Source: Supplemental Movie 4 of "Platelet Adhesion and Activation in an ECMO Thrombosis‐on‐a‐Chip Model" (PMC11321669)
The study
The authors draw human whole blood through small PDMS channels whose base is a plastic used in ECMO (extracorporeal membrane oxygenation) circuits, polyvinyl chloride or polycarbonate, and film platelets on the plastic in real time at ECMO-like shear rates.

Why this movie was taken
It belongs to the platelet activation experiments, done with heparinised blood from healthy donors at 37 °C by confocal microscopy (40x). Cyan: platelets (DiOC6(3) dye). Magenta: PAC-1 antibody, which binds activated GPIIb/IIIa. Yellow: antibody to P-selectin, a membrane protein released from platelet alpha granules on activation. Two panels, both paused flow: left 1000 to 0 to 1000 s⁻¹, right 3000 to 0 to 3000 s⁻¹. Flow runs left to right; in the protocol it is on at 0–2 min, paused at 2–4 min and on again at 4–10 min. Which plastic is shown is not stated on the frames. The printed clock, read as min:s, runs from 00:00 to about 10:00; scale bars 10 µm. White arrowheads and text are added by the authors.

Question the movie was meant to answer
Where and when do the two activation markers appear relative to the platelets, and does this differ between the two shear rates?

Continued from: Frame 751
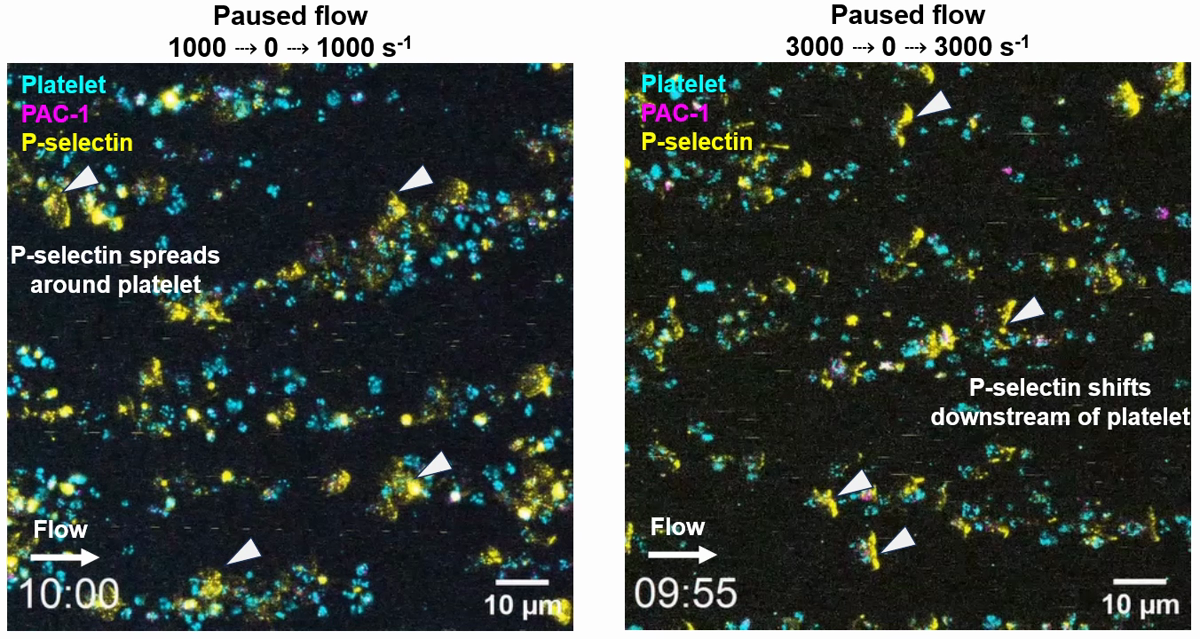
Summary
Platelets from flowing blood attach to the circuit plastic, probably through adsorbed von Willebrand factor and fibrinogen, then some activate there. Until about 01:20 contacts were few and often brief, some stepping several micrometres downstream, and almost nothing held at 3000 s⁻¹. Stable capture at 1000 s⁻¹ began by 01:45, before the scheduled pause; at 3000 s⁻¹ it rose as flow slowed, from about 02:20, so drag had probably limited it. Near-stasis let platelets accumulate by 04:00. When flow returned, most held and more joined, forming rows and clusters by 05:20, which suggests matured bonds and a primed surface.

Two sources supplied each marker. Bright P-selectin bodies, some also PAC-1-positive, arrived from the blood throughout, and a few platelets were PAC-1-positive when first seen. Residents gained PAC-1 in place from about 02:45 and P-selectin in place from about 04:10–05:20. From 05:20 to the end, platelet-dye area about doubled at 1000 s⁻¹ and rose by about half at 3000 s⁻¹, whereas P-selectin area rose roughly fivefold at both, as patches at 1000 s⁻¹ and downstream arcs at 3000 s⁻¹. PAC-1 area changed far less. Most platelets never showed both markers clearly.

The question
Partly answered. PAC-1 appears on scattered platelet bodies at both rates, some already positive on arrival (about 03:00, 04:40–04:50) and some strengthening during the pause and by 05:20, then stays patchy. P-selectin appears first as bodies already bright on arrival (00:00, 02:20), and later on attached platelets (04:10–05:20, marked from 06:20 and stronger at the end). Its location differs between these fields: around platelets and over the nearby plastic at 1000 s⁻¹, with only a weak downstream bias; along downstream margins at 3000 s⁻¹, where the bias becomes clear across the field from about 06:50. PAC-1 timing differs little; capture starts later at 3000 s⁻¹. In the study's separate continuous-flow movie, 3000 s⁻¹ leaves the middle of the channel almost bare for 10 minutes while islands grow at 1000 s⁻¹, so the pause probably enabled the 3000 s⁻¹ deposits here. That movie carries no activation markers and may not match this plastic or donor. With one field per rate, the movie cannot establish how general the difference is, or what the pause does to activation itself.

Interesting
1. P-selectin arcs at 3000 s⁻¹ lie across the flow and hold position from 07:30 onward; one bar forms when two fixed deposits join. Some crescents at 1000 s⁻¹ also start on the downstream side but then fill into patches. This suggests an anchored downstream margin that collects P-selectin, and that higher shear prevents or delays its spread, rather than trailing tethers. Moderately sure. Reverse the flow, add a membrane dye, and inhibit actin: drag-swept protein should relocate.

2. Bright, dye-poor P-selectin bodies arrive before many residents activate, and platelets gather beside or downstream of some (02:40). They could be spent platelets or fragments that seed capture; two briefly looked hollow (04:25–04:40), as a rounded, swollen cell might. Yet one cluster kept growing after its body left by 05:25. Sure of the association, unsure of identity or cause. Stain for CD41, phosphatidylserine and mitochondrial potential, then map landing sites around the bodies with and without P2Y12 or GPIb blockade.

3. Several residents gain PAC-1 minutes before nearby P-selectin, at 1000 s⁻¹ (PAC-1 from 02:45–04:20, P-selectin from 06:20–06:40 in two) and in at least one platelet at 3000 s⁻¹ (PAC-1 by 03:35, P-selectin from about 05:20). Integrin opening may need weaker signalling than granule release. Moderately sure for those cells; antibody kinetics and fibrinogen competition could distort the timing. Track single platelets with calcium imaging, swapped fluorophores and a non-competing integrin reporter.

